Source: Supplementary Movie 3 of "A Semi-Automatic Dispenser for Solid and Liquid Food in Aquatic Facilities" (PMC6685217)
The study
The authors built a portable, hand-held dispenser that delivers dry food or live food in water to zebrafish tanks. Live food (rotifers or brine shrimp nauplii) passes through a stirred reservoir, a pump and tubing. They filmed these microorganisms before and after passage to compare survival and motility.

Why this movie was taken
It shows rotifers (Rotifera, a live fish feed) in the control condition, before any passage through the dispenser, and illustrates the tracking method. The animals are filmed in greyscale through a binocular microscope with a camera at 25 Hz; no fluorescent marker is described. The file is an edited clip: first the motion alone (labelled "Real-time motion"), then the same movie with tracking from the authors' FastTrack software overlaid; it ends on a credits card. The meaning of the overlay colours is not stated. No scale bar or clock is visible in the frames available, and the duration of the recording is not stated.

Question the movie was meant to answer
How do individual rotifers move in the control condition, and how well can each be followed by the tracking software?

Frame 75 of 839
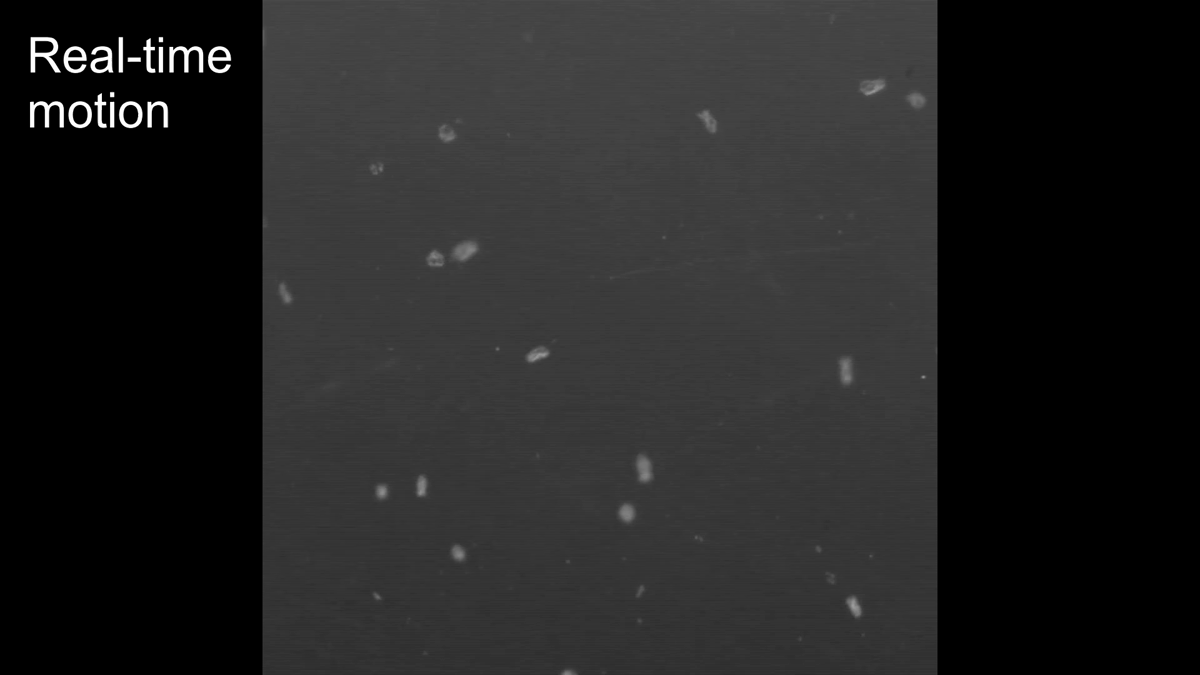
Each rotifer is a multicellular animal, typically a fraction of a millimetre long, that swims and feeds with one organ, the corona, a crown of beating cilia at the head. In rotifers generally, the corona pulls the animal forward, often along a helical path, while drawing food particles toward the mouth; muscles retract the head and foot when the animal is disturbed. At this scale drag overwhelms inertia, so a rotifer stops almost at once when its cilia stop. Sustained travel therefore indicates working cilia, and that makes motility a useful readout of whether live feed survives handling. These animals have not passed through the pump and tubing, so their swimming sets the baseline.

Here about fifteen rotifers are spread singly through the water, with only a few close neighbours and no clumping. Their unstained bodies stand out brighter than the water. Some look elongated and others nearly round, probably because they are seen side-on or end-on, though contraction or differences in size could contribute. Some are crisp and others soft, which suggests they occupy different depths. The faint smaller specks may be food or debris. The cilia are not resolved, and a single frame cannot show who is swimming; that must come from displacement in later frames.

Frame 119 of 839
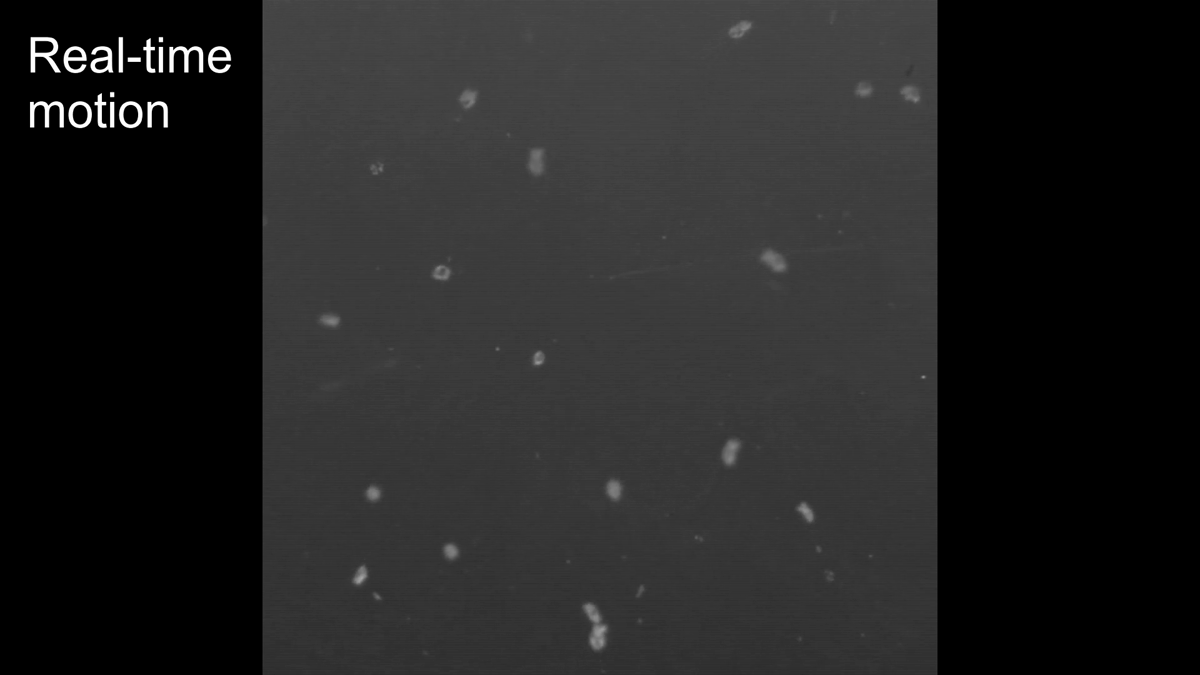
Most of the rotifers are swimming under their own power, each on its own course, so the coronal cilia in this unhandled group are evidently working. Neighbours head in different directions while the small specks stay put, which rules out a common drift. One animal low in the centre swings through a U-shaped turn, its long axis rotating with its path; another, on the right, curves from upward travel toward the centre. Such turns probably come from uneven ciliary thrust or body bending, neither resolved here.

Activity varies: one rotifer at upper left hardly moves. A central animal goes from elongated to round with almost no displacement, probably by tipping end-on, though retraction of head and foot is possible; it is not necessarily impaired. At upper right, two rotifers overlap and then separate, apparently passing at different depths. Two bodies entering at the bottom edge stay close together, perhaps in contact. Such encounters are where a tracker could swap identities.

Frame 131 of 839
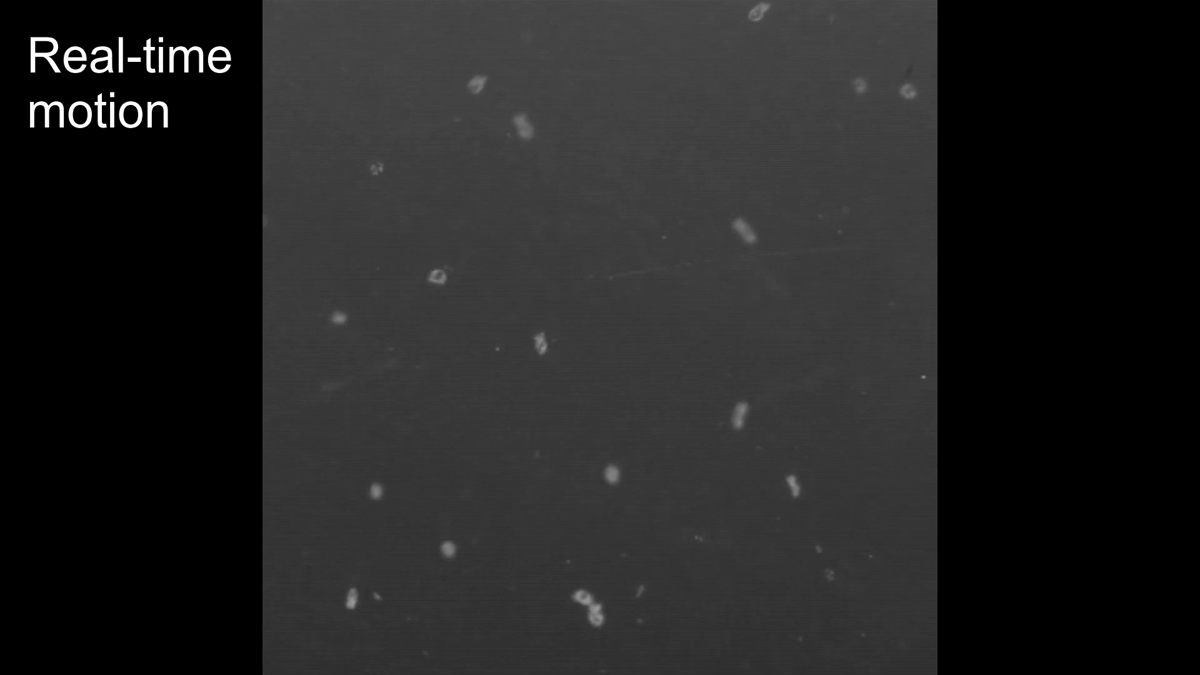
Apparent swimming speed goes with body orientation: the rotifers seen lengthwise advance about a body length or more along their long axes, while most of the rounded ones shift only slightly. This fits a corona at the front driving each animal head-first, with the round profiles being bodies pointed up or down the water column. Their swimming in depth would barely register in a two-dimensional track, so a slow animal here need not be a weak one, though contraction could also give a round, slow profile.

The small central rotifer stays compact at first, then lengthens as it starts moving upward. That shows it is responsive and not impaired; it has either tipped back into the image plane or re-extended its head and foot, and the two cannot be separated here.

The two bodies near the bottom travel upward still touching while the line between them swings round. This makes actual contact or attachment more likely than a chance overlap, though independent swimmers remain possible.

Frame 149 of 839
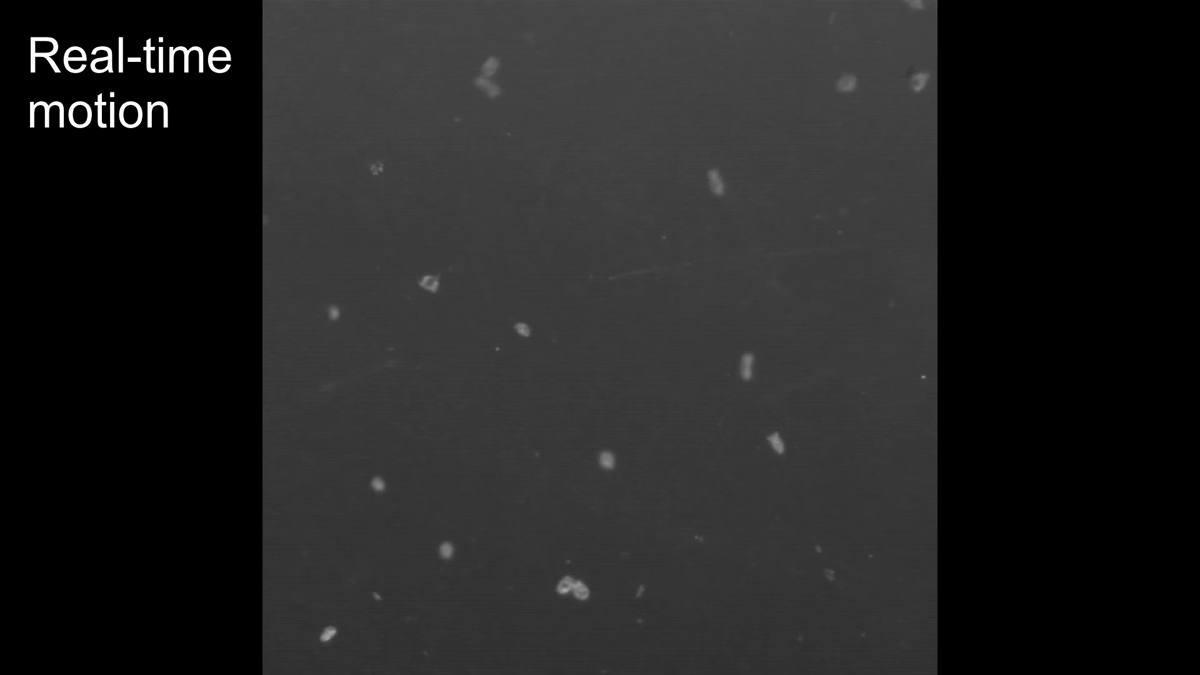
The two joined rotifers keep touching while the line between them swings further round, strengthening the case that they are attached rather than passing. The pair advances only about half as far as the fastest lengthwise swimmers, as expected if two coronas push in different directions and part of the thrust turns the pair. Adhesion by the foot is possible; what holds them is not resolved.

The central animal again shortens from elongated to compact as it turns, slows, then moves on. This cycling between profiles favours repeated tipping through depth over damage, though brief retraction remains possible.

Near the upper left, a lengthwise swimmer closes on a slower neighbour until their outlines merge. The neighbour has blurred to a similar softness, so it has probably changed depth, and contact is possible but unproven. A small cluster of bright granules nearby has not moved at all. With separate grains and no body outline, it is more likely debris or animal remains than a resting rotifer. Another swimmer is leaving the field at the top, which will end its track without any loss of motility.

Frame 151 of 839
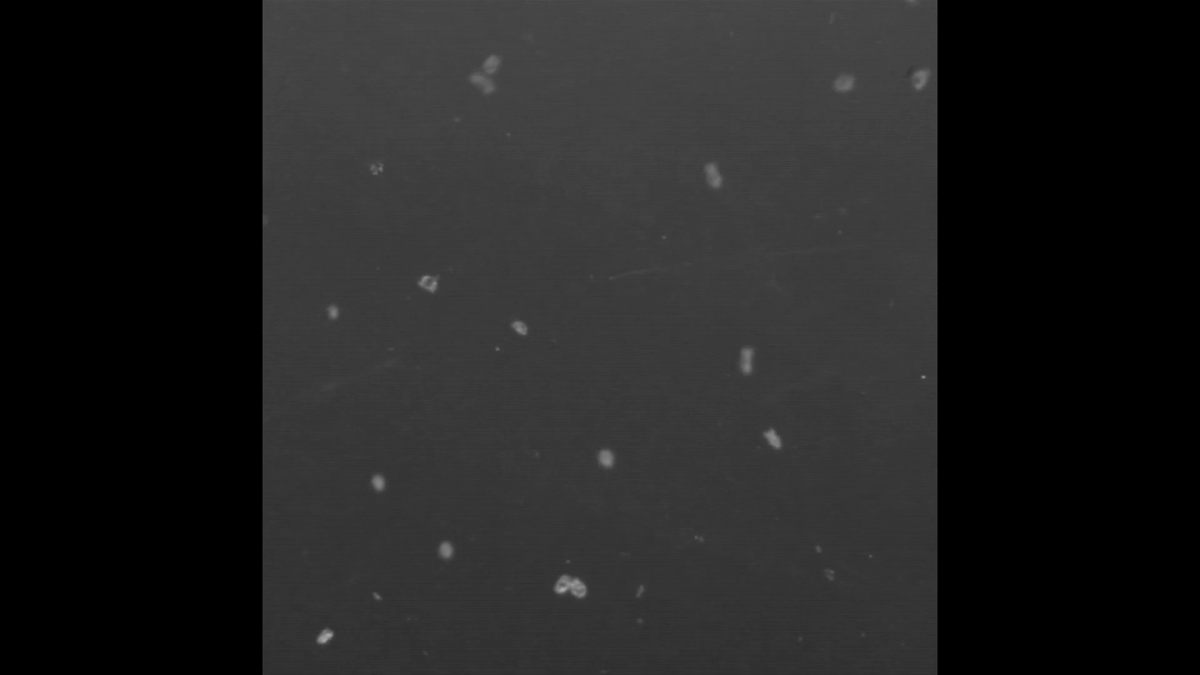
The rotifers continue on their established courses; the interval is too short for much turning, so it mainly samples their steady ciliary propulsion. The faster lengthwise swimmers in the center and right advance about a fifth of a body length along their long axes. If these frames keep the 25 Hz timing, that is roughly two and a half body lengths per second, a rough estimate from so small a step. The rounded animals shift very little, so the contrast between body orientations holds. The granules at upper left do not shift at all, as expected of debris.

The encounter near the top left looks more like a pass than an attachment: the lengthwise swimmer slides along its own axis toward the left while its neighbor edges the other way. Their outlines still touch, so crossing at different depths and a brief contact both remain possible. The two bodies near the bottom shift left together without separating, which still favors a physical link.

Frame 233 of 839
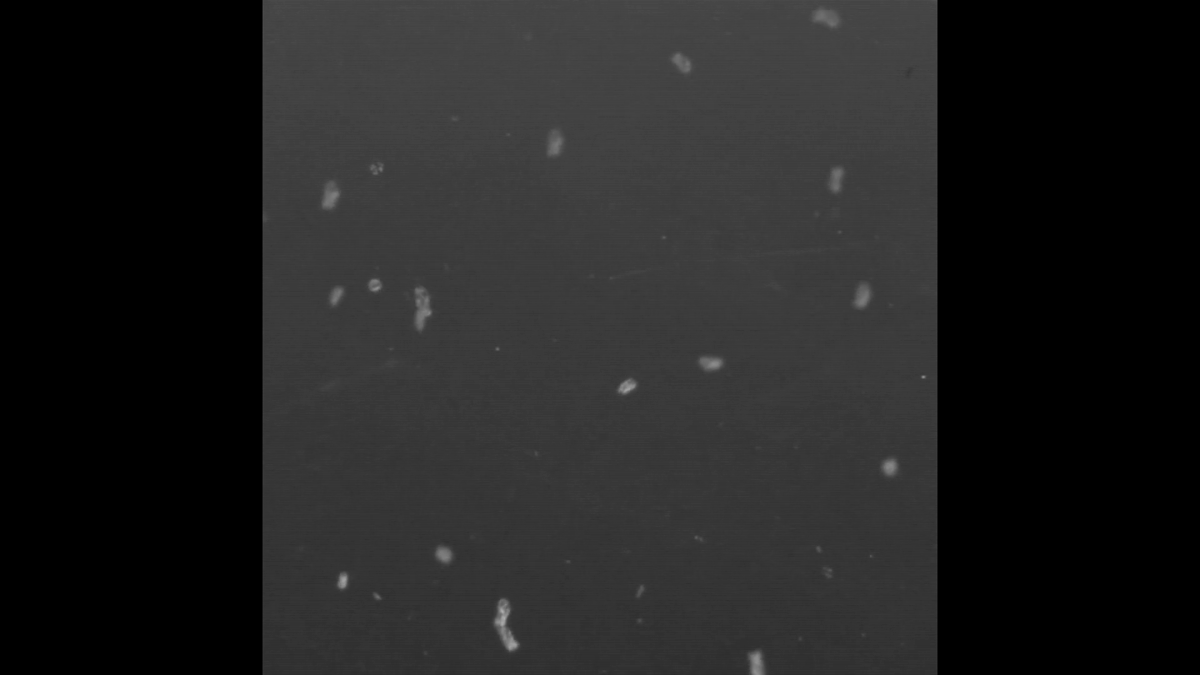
Several rotifers now convert turning in place into travel, which strengthens the view that a rounded outline is usually an orientation and not a loss of vigour. Two animals that were round, one below the center and one at lower left, lengthen and swim off along their long axes. The small central swimmer does the reverse, crossing leftward and then becoming compact and nearly stationary. One rounded animal at lower left stays put throughout, but it rocks rhythmically by about half a pixel to a pixel while nearby debris is ten times steadier. The rhythm, about 1.4 cycles per second if 25 Hz holds, fits a live animal held end-on and rolling with its corona beating, though the cilia are not resolved.

The joined pair opens from side by side to almost end to end, then bends and swings downward without parting. This suggests a flexible, local link, perhaps at the foot, with each corona pulling separately.

Near the center, two rotifers meet, pass and continue on opposite courses, so proximity alone does not bind them; the top-left pair has also separated. At left, a swimmer now overlaps a slower neighbor, either touching it or crossing at another depth.

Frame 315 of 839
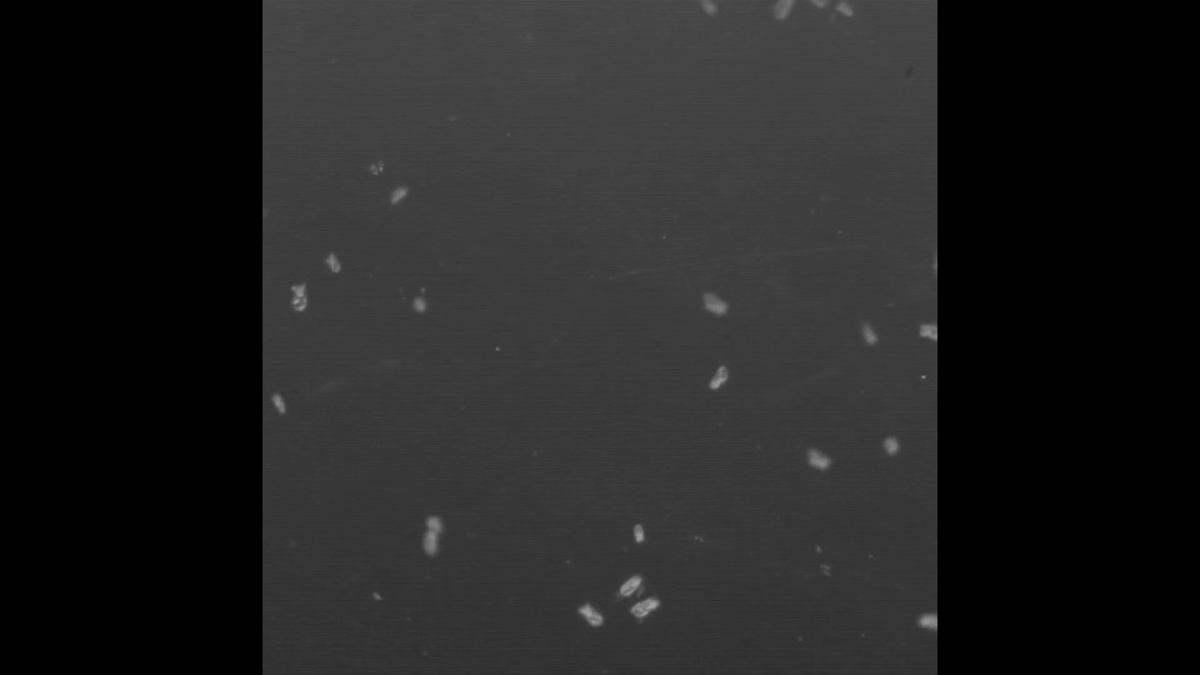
Resting rotifers can restart abruptly. The small ring-shaped animal at left stays put for about half of this interval, then elongates and swims off up and left, so its stillness was not loss of viability.

The swimmer that overlapped a slower neighbor at left pulls clear and curves away, so that was a pass rather than an attachment.

The joined pair folds from end to end into side by side, and late in the interval a third rotifer swims leftward across the lower partner, their outlines merging for a moment. As it crosses, a narrow gap opens between the two partners, the first since they came fully into view. They have probably just let go, perhaps helped by the passing animal, though a thin link through the foot is not excluded.

At lower left, a newcomer from the bottom edge swims up to the rounded rotifer. That animal then shifts upward about a body length with it, perhaps pushed or attached, though it may have begun swimming by itself. These crowded moments are where track identity is most at risk.

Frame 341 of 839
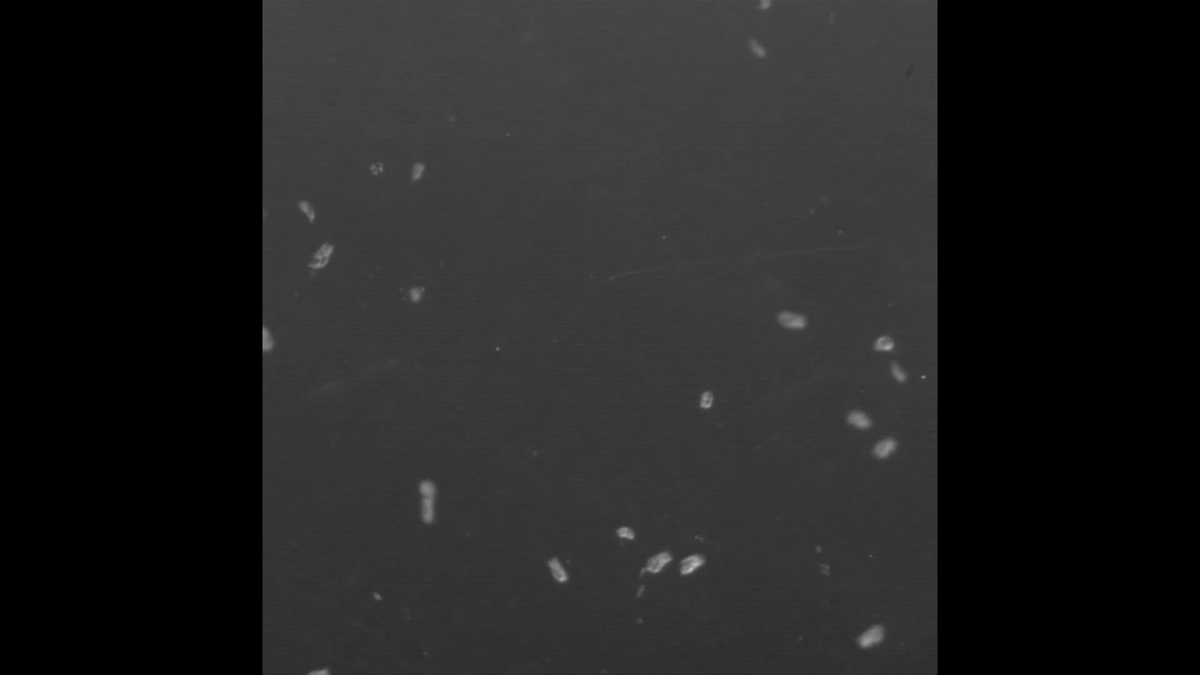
The formerly joined rotifers now have a clear, widening gap between their bodies. They swim in roughly the same direction, but the one that started behind covers more ground, so they have probably released. The slower animal passes a faint rod that has lain in the same place since before the pair arrived, so the rod is debris and did not hold them. A short, thin projection does travel with the slower animal, at its rear, and is probably its foot. Many rotifers glue themselves with secretions from glands in the foot, so temporary foot adhesion is a plausible link, though no attachment point was resolved.

The lower-left pair lines up end to end and rises together about a body length, so pushing or attachment is now more likely than a brief encounter.

On the right, two pairs pass closely without sticking. In one, a swimmer ends almost exactly where the other began, so only continuous tracking preserves identity. The central swimmer shortens as it slows to a stop, again consistent with tipping through depth or retracting.

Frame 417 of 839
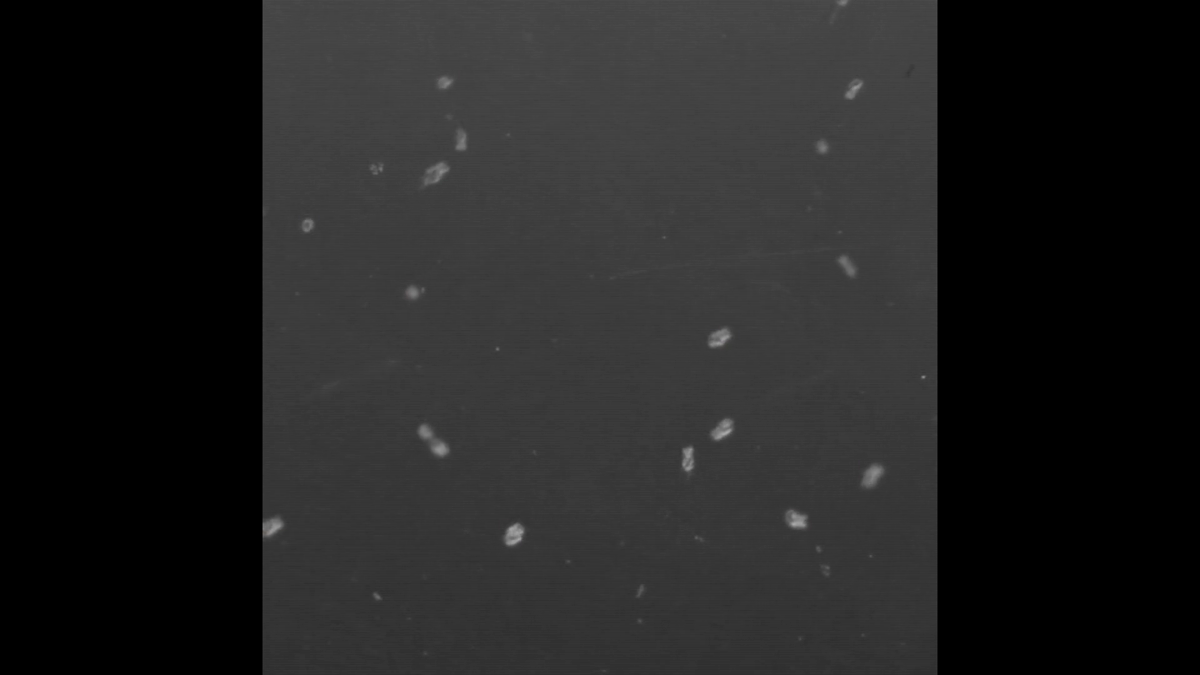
The formerly joined rotifers have separated completely: one swims upward while the other turns, rounds briefly and heads right, leaving several body lengths between them. Independent courses make a remaining tether very unlikely. The upward swimmer still trails a thin projection that keeps pace with its body, so this is most likely its own extended foot.

Two other rotifers now meet. One becomes ring-shaped and nearly stationary, and a smaller neighbor swims into it until their outlines merge. This may be contact or crossing at different depths; separate identities are already hard to keep.

The lower-left pair rises, stalls, then pivots without parting. The rounded animal rides in front of the lengthwise one, so the corona of the rear animal could be pushing it; attachment fits as well. The central rotifer rests in compact form, then lengthens and swims off in a curve, again showing that pauses are reversible. Near the upper left, opposing swimmers pass without sticking, while the motionless granules beside them have still not moved.

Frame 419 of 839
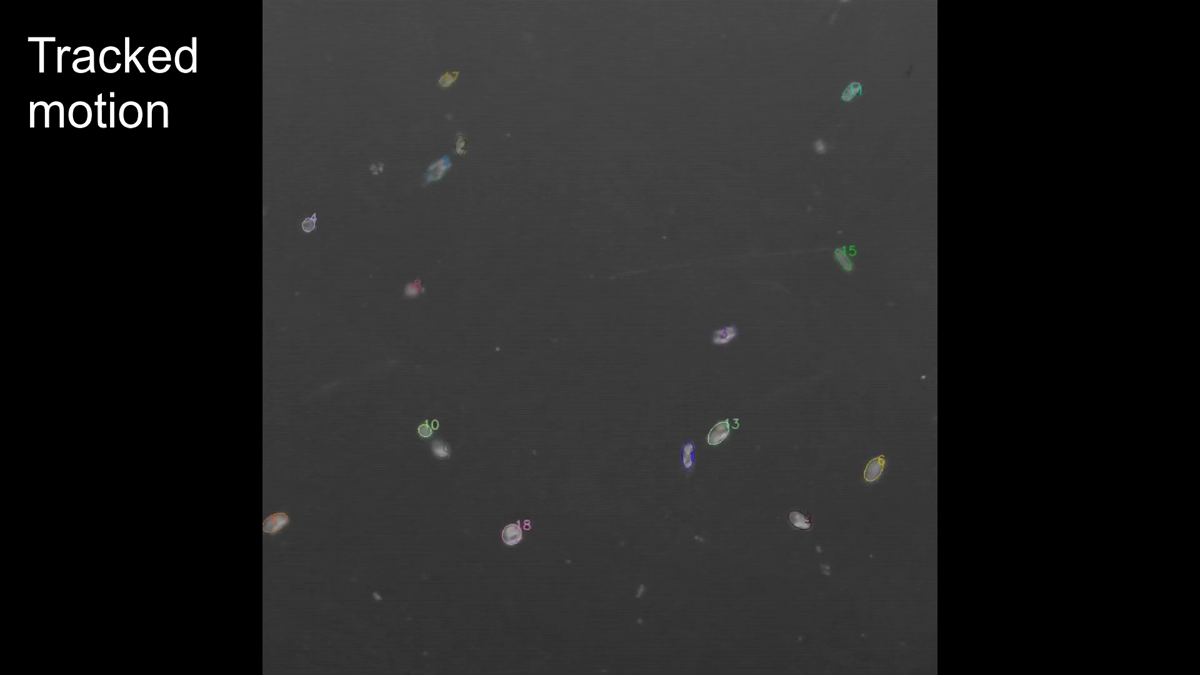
The rotifers keep swimming through the switch to the tracked section. Their positions carry over in steps of at most about a quarter of a body length, so here the overlay continues the swimming rather than returning to the start. The lengthwise animals on the right still advance along their long axes, as expected from a corona pulling head-first, while the rounded ones barely shift.

The software appears to mark essentially every animal in view, about seventeen. Two marks are easy to miss because they are drawn almost as grey as the scene: the lower member of the lower-left pair carries a faint 0, and the soft rounded body at upper right has a trace of a mark beside it. A body that looks unmarked may therefore still be followed.

The granules at upper left have no outline, as expected of debris or animal remains. The ring-shaped animal near them is tracked as 4 despite barely moving, so the software does not require motion.

